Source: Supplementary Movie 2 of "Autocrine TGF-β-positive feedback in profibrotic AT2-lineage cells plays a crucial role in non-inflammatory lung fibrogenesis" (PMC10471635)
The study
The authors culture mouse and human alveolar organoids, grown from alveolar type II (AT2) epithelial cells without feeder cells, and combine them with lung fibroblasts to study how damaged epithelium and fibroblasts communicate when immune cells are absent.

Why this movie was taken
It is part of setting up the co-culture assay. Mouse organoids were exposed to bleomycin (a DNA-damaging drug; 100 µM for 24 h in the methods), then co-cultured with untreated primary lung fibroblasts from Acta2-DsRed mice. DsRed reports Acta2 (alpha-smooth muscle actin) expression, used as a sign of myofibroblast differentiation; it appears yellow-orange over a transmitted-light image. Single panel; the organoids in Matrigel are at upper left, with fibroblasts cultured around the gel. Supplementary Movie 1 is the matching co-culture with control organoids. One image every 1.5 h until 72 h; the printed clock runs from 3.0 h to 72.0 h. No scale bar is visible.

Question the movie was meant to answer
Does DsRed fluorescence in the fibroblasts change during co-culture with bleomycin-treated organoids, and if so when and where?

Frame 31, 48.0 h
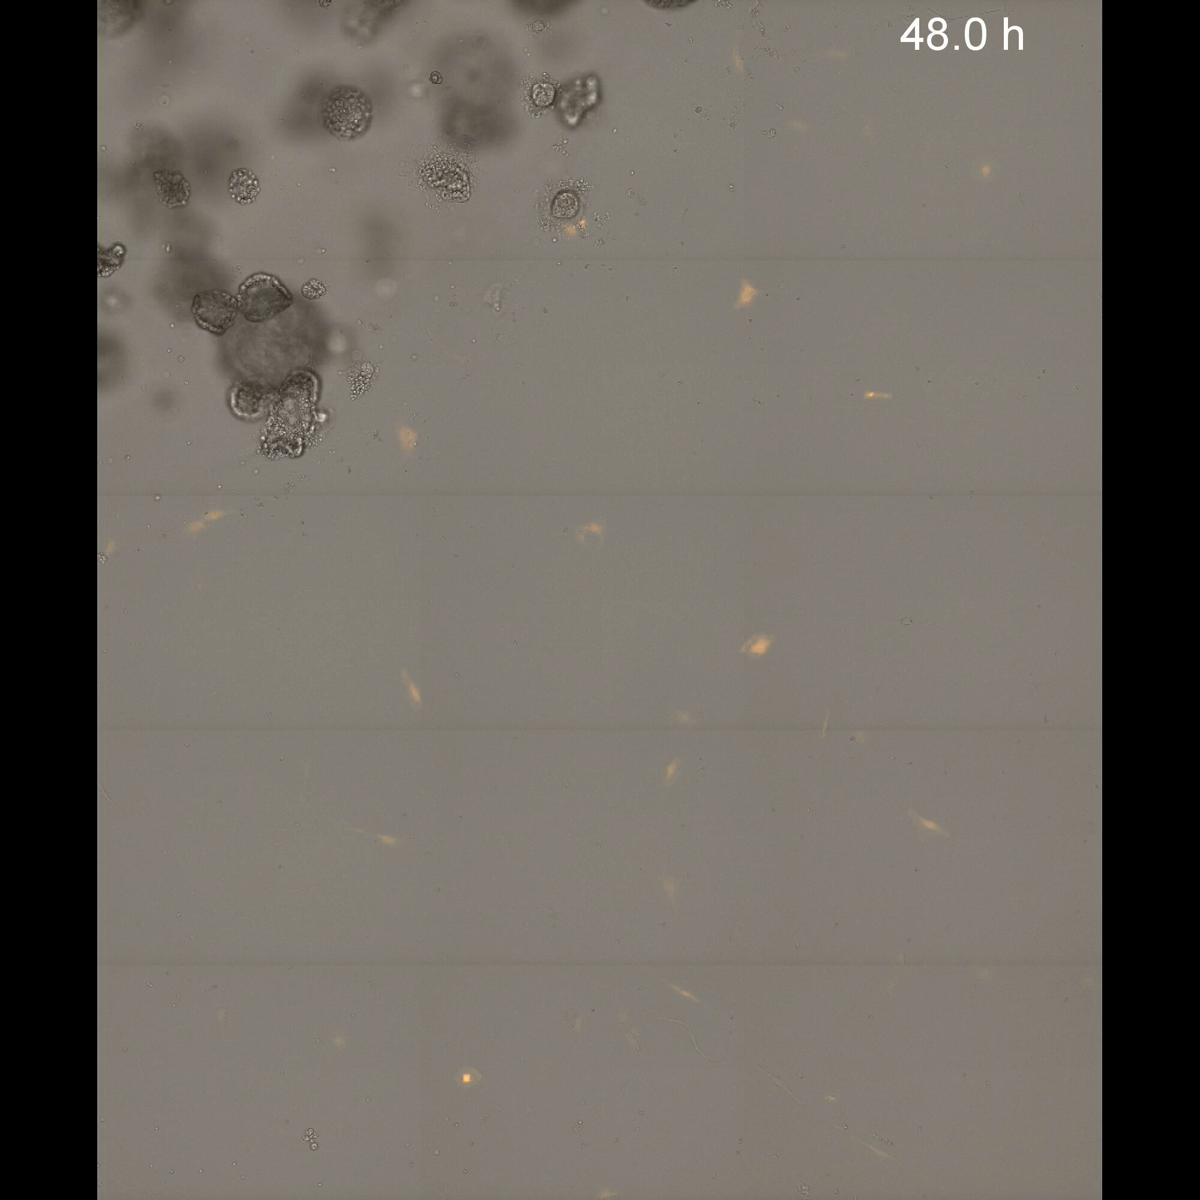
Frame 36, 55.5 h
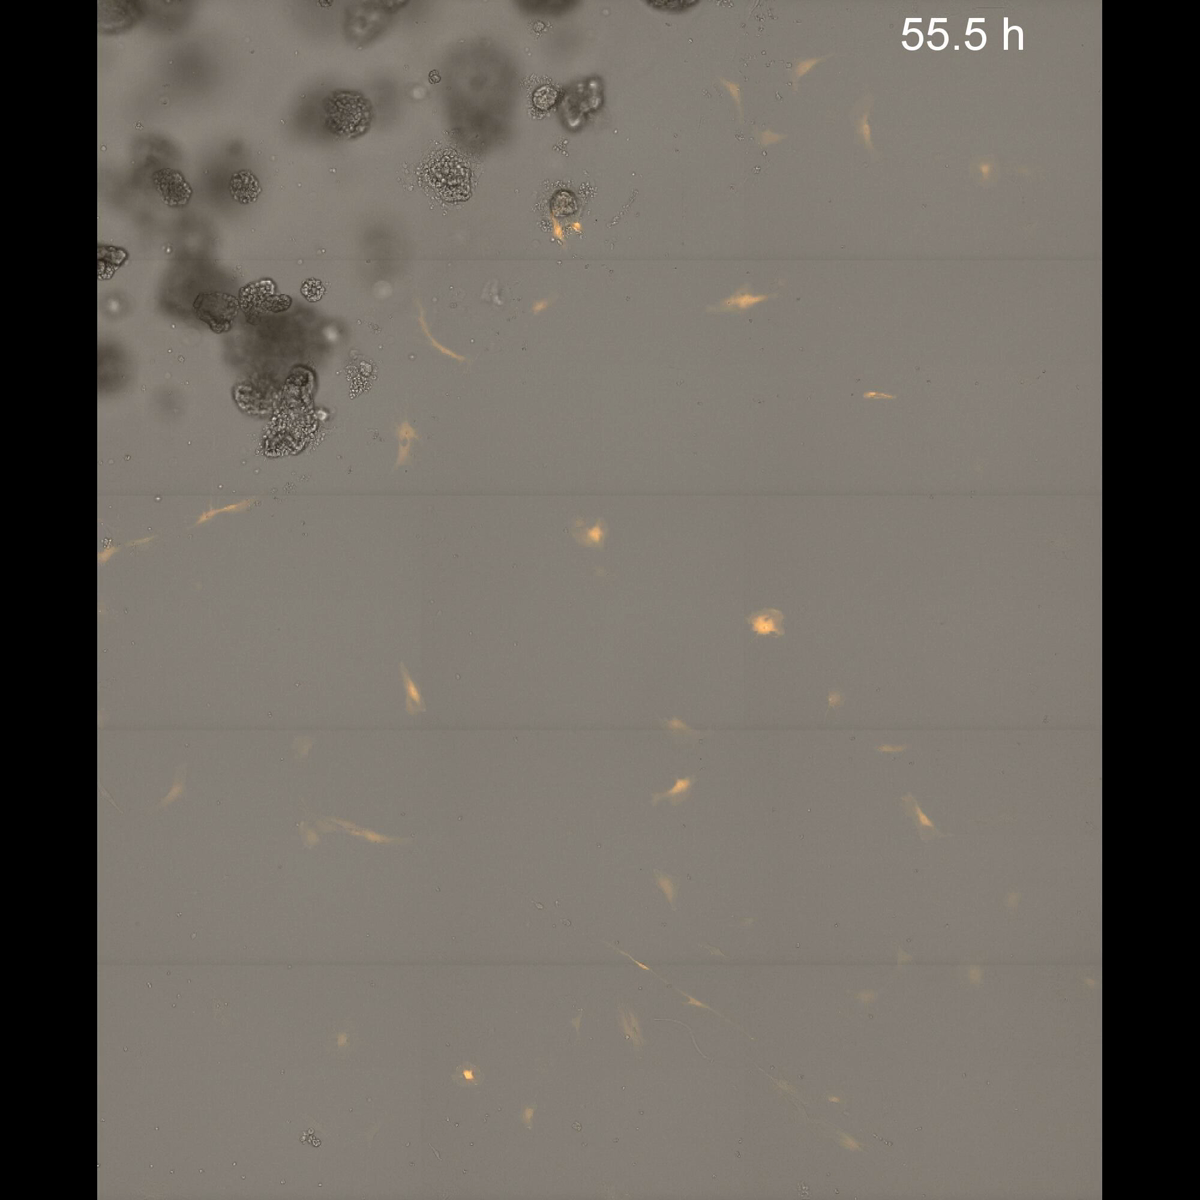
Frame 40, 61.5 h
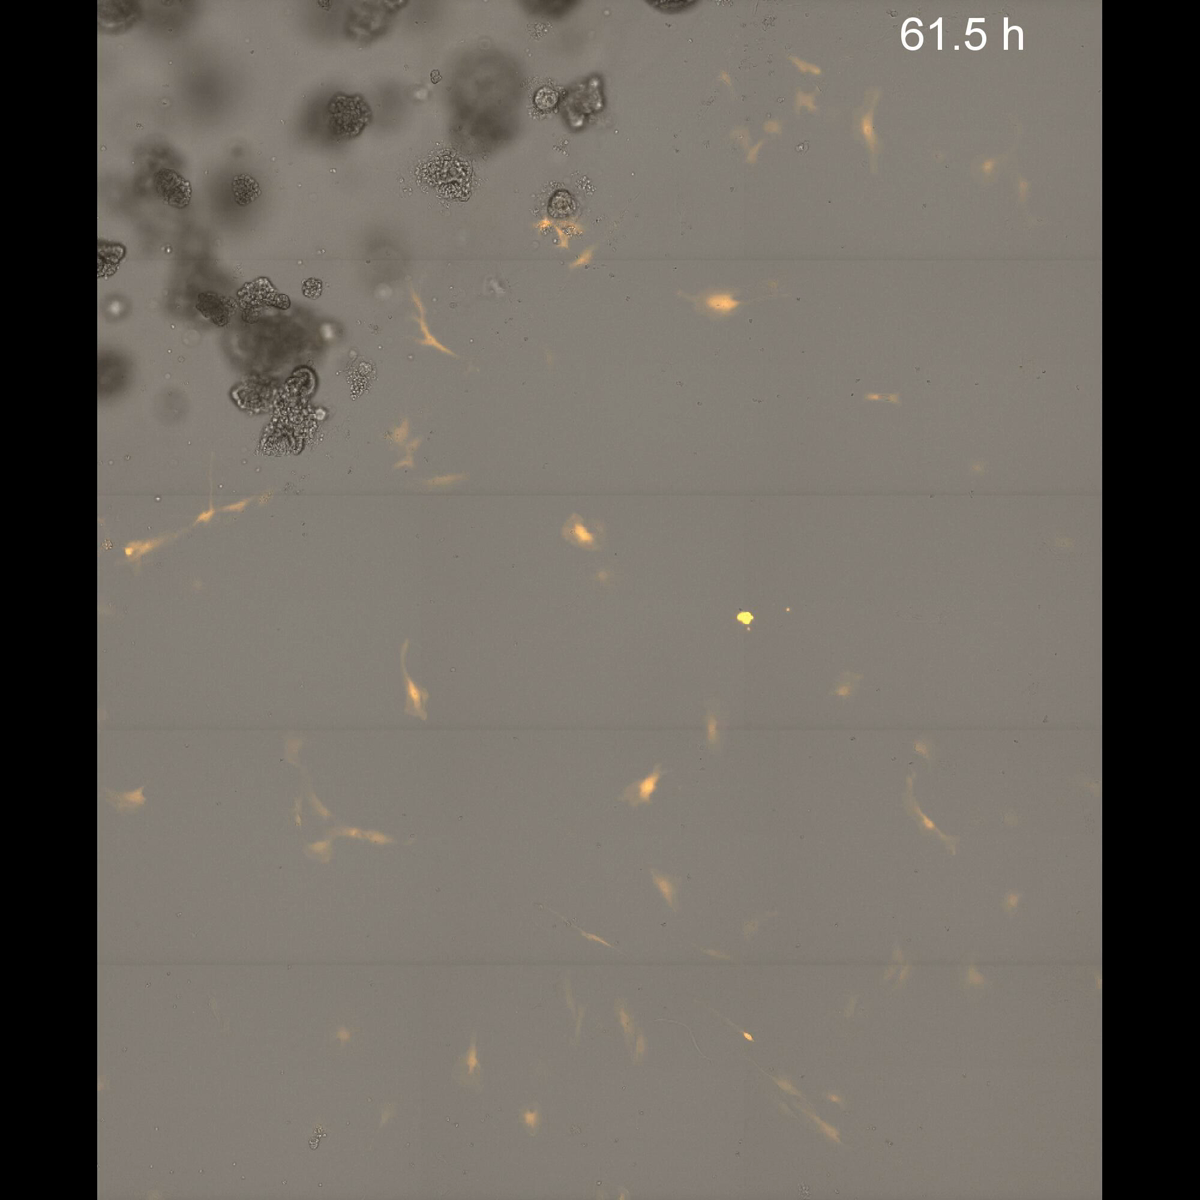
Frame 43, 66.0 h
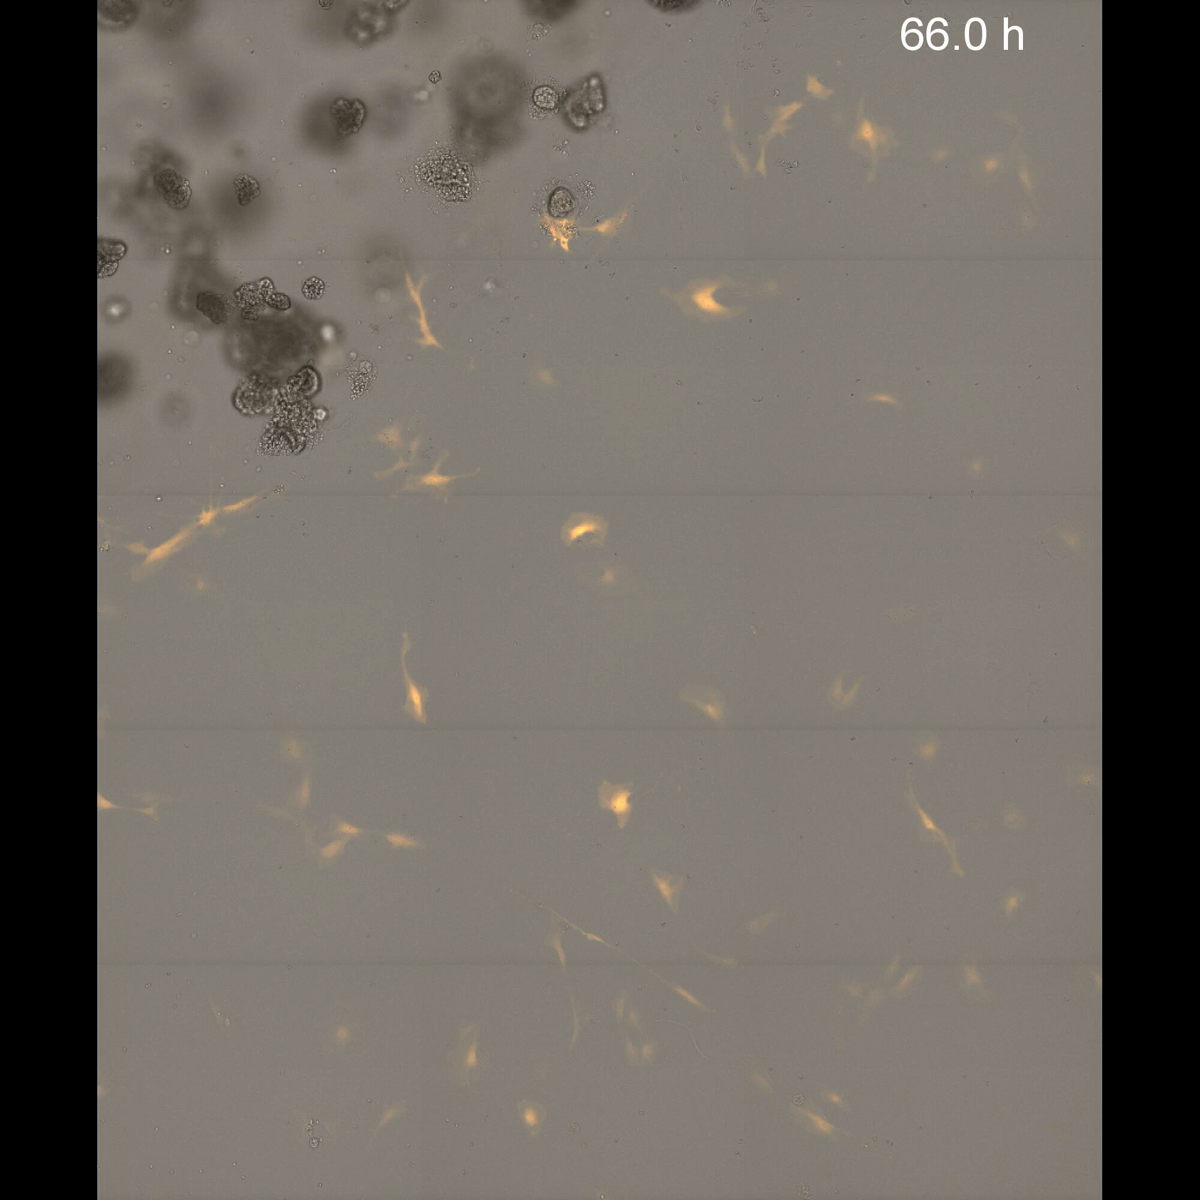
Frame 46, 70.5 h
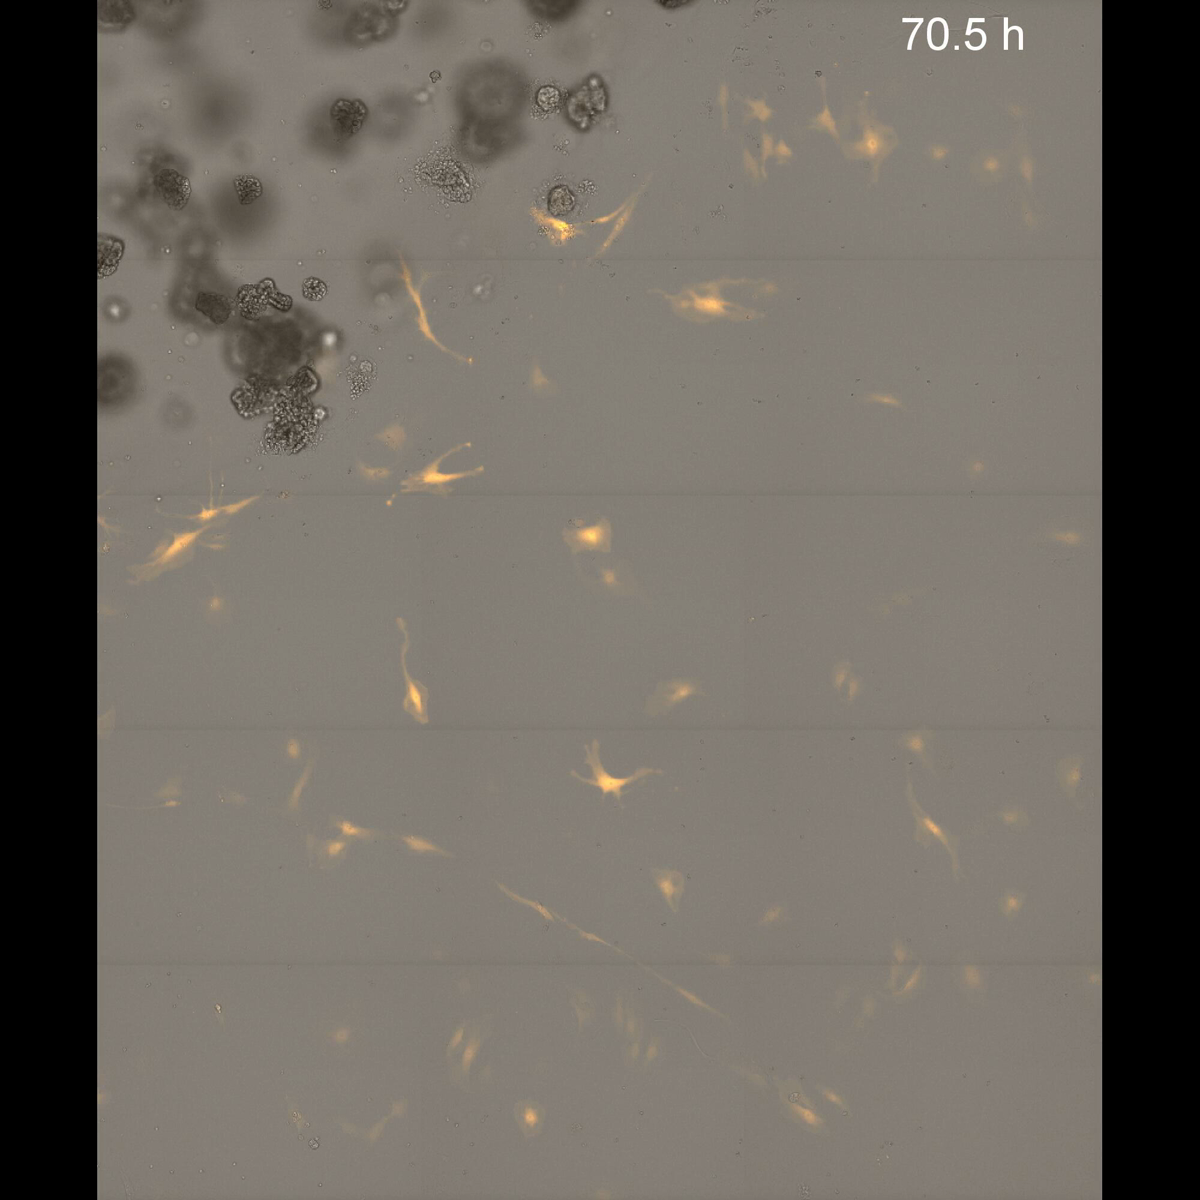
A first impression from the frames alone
The organoid that fibroblasts contact looks more cyst-like while most others collapse. At 3-12 h this organoid is one of the ragged, granular ones. From about 42-51 h it shows a smoother, rounder rim with a clearer interior. DsRed first appears against it at about 45 h, just as several other cysts lose their lumens. It still has a rounded outline at 72 h, although darker and internally folded, and positive cells form an arc beneath it. Fibroblasts are known to support AT2 growth in feeder-based cultures, so contact might preserve or partly rescue injured epithelium. The reverse is also possible: a surviving organoid may attract or activate fibroblasts. This is one organoid, and its sharper rim could partly reflect a small focus change.

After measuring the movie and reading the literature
Organoid touched by fibroblasts is not rescued
The one damaged lung organoid that fluorescent fibroblasts reach shrinks and stays a small grainy ball without a cavity, becoming rounder before they arrive and less regular while they touch it, so the movie gives no evidence that contact restores it.

What this movie cannot test comes first: one organoid (1 of 1) is contacted, there is no injured culture without fibroblasts, no z-stack and no viability dye. Cause is therefore untested; what can be tested is whether the described change happens, and when.

The organoid (T) sits near the gel margin within a ring of granular debris. Its own edge is continuous at 3 h; the ragged look is mainly debris. It is a small granular ball throughout, with no lumen in any frame. It shrinks in all six trace settings; by the inner edge, 885 px2 at 3-8 h, 501 at 42-46 h, 473 at 68-72 h. The first reader was right that the rim is smoother at about 42-51 h: roughness is low then in six of six settings. But it is already low at 36-40 h. DsRed beside T is first counted at 42 h and reaches the outline, in projection, at 51 h. During contact, at 54-60 h, the outline is rougher than at 48-52 h in six of six settings. The interior becomes up to about 15% less grainy at 42-46 h and then returns.

One neighbour, U, is the useful comparison. It has no DsRed pixel within 35 px in 47 of 47 frames, yet it shrinks (636 to 369 px2), ends rounder than T and brightens inside more. Roundness therefore does not require DsRed cells, in one organoid.

Several results cut the other way. A second uncontacted debris-ringed organoid fell apart by 21 h, although before any DsRed. T loses little area after 42 h. U is rougher than T at 36-46 h. An unlabelled spindle lies near T from about 25-30 h, and sorted fibroblasts start DsRed-negative, so earlier contact cannot be excluded. T's tile is among the earlier ones to turn DsRed-positive, with 12 of 67 earlier, which leaves local activation open.

The paper uses the movies for the DsRed rise and plots endpoint DsRed measures. It reports smaller, more apoptotic bleomycin organoids, and Fig. 5e shows supernatant alone raises fibroblast Acta2. The nearest outside paper opened, PMC8693665, reports smaller spheroids after bleomycin without fibroblasts. PMC11585087 reports fibroblast-induced cystic growth over 21 days, which is not what T does.

Verdict: a rounder rim and adjacent DsRed cells are real; the cyst-like change is not, and rescue by contact is unsupported. Nothing new is established.

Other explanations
1) Focus or axial movement makes the rim sharper. FOR: rim contrast changes; a stationary debris cluster varies in sharpness (129 at 3 h, 15-50 later), although its own shape changes early. AGAINST: T's area also falls and adjacent debris stays in focus. Partial contributor about 50%; sole cause about 10%.
2) Contact preserves or rescues T. FOR: T stays round to 72 h, area loss after 42 h is small, grain dips briefly, one uncontacted peer disintegrated, and an unlabelled spindle lies near T from about 25-30 h and could act before DsRed. AGAINST: no lumen, no regrowth, roughness rises in contact, U survives without DsRed cells. Rescue about 2%; weak preservation about 5%.
3) T attracts or activates fibroblasts locally. FOR: the 100-px tile holding T turns positive at frame 29, among the earlier ones, with 12 of 67 positive tiles earlier. AGAINST: those earlier tiles include far-field ones positive at frame 19 (30 h), and DsRed rises over the whole field. About 20%, not resolved by one site.

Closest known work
PMC10471635 (source, opened): bleomycin organoids are smaller and more apoptotic; same system, accounts for shrinkage in kind; no contact-resolved shape. PMC8693665 (opened, passages), nearest outside paper: bleomycin lowers viable cells and spheroid diameter in fibroblast-free human alveolar organoids, and matrix shrinks when fibroblasts are present; same direction as T and U, but human cells and population measures. PMC11585087 (opened, passages): fibroblasts make human AT2 organoids larger and cystic over 21 days; T neither grows nor becomes cystic, and is bleomycin-injured. PMC6702233 (abstract opening only): AT2 expansion methods rely on mesenchymal co-culture. Left as new: nothing established; only an untested single-organoid contact.

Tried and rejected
Variance segmentation merged body, debris and DsRed; areas discarded. First polar trace locked on inner structure; shapes discarded, DsRed counts and focus proxy kept. Second trace under-traced some early frames of T and failed at frames 22 and 28 of U; superseded by six-setting traces, which keep the overall shrinkage and the order of smoothing before DsRed but show area loss after 42 h is small and the grain dip is up to about 15%. A check mid-size areas at 18-26 h in the rim setting are unreliable (failed frames 10, 13). Debris texture by sector inconclusive.

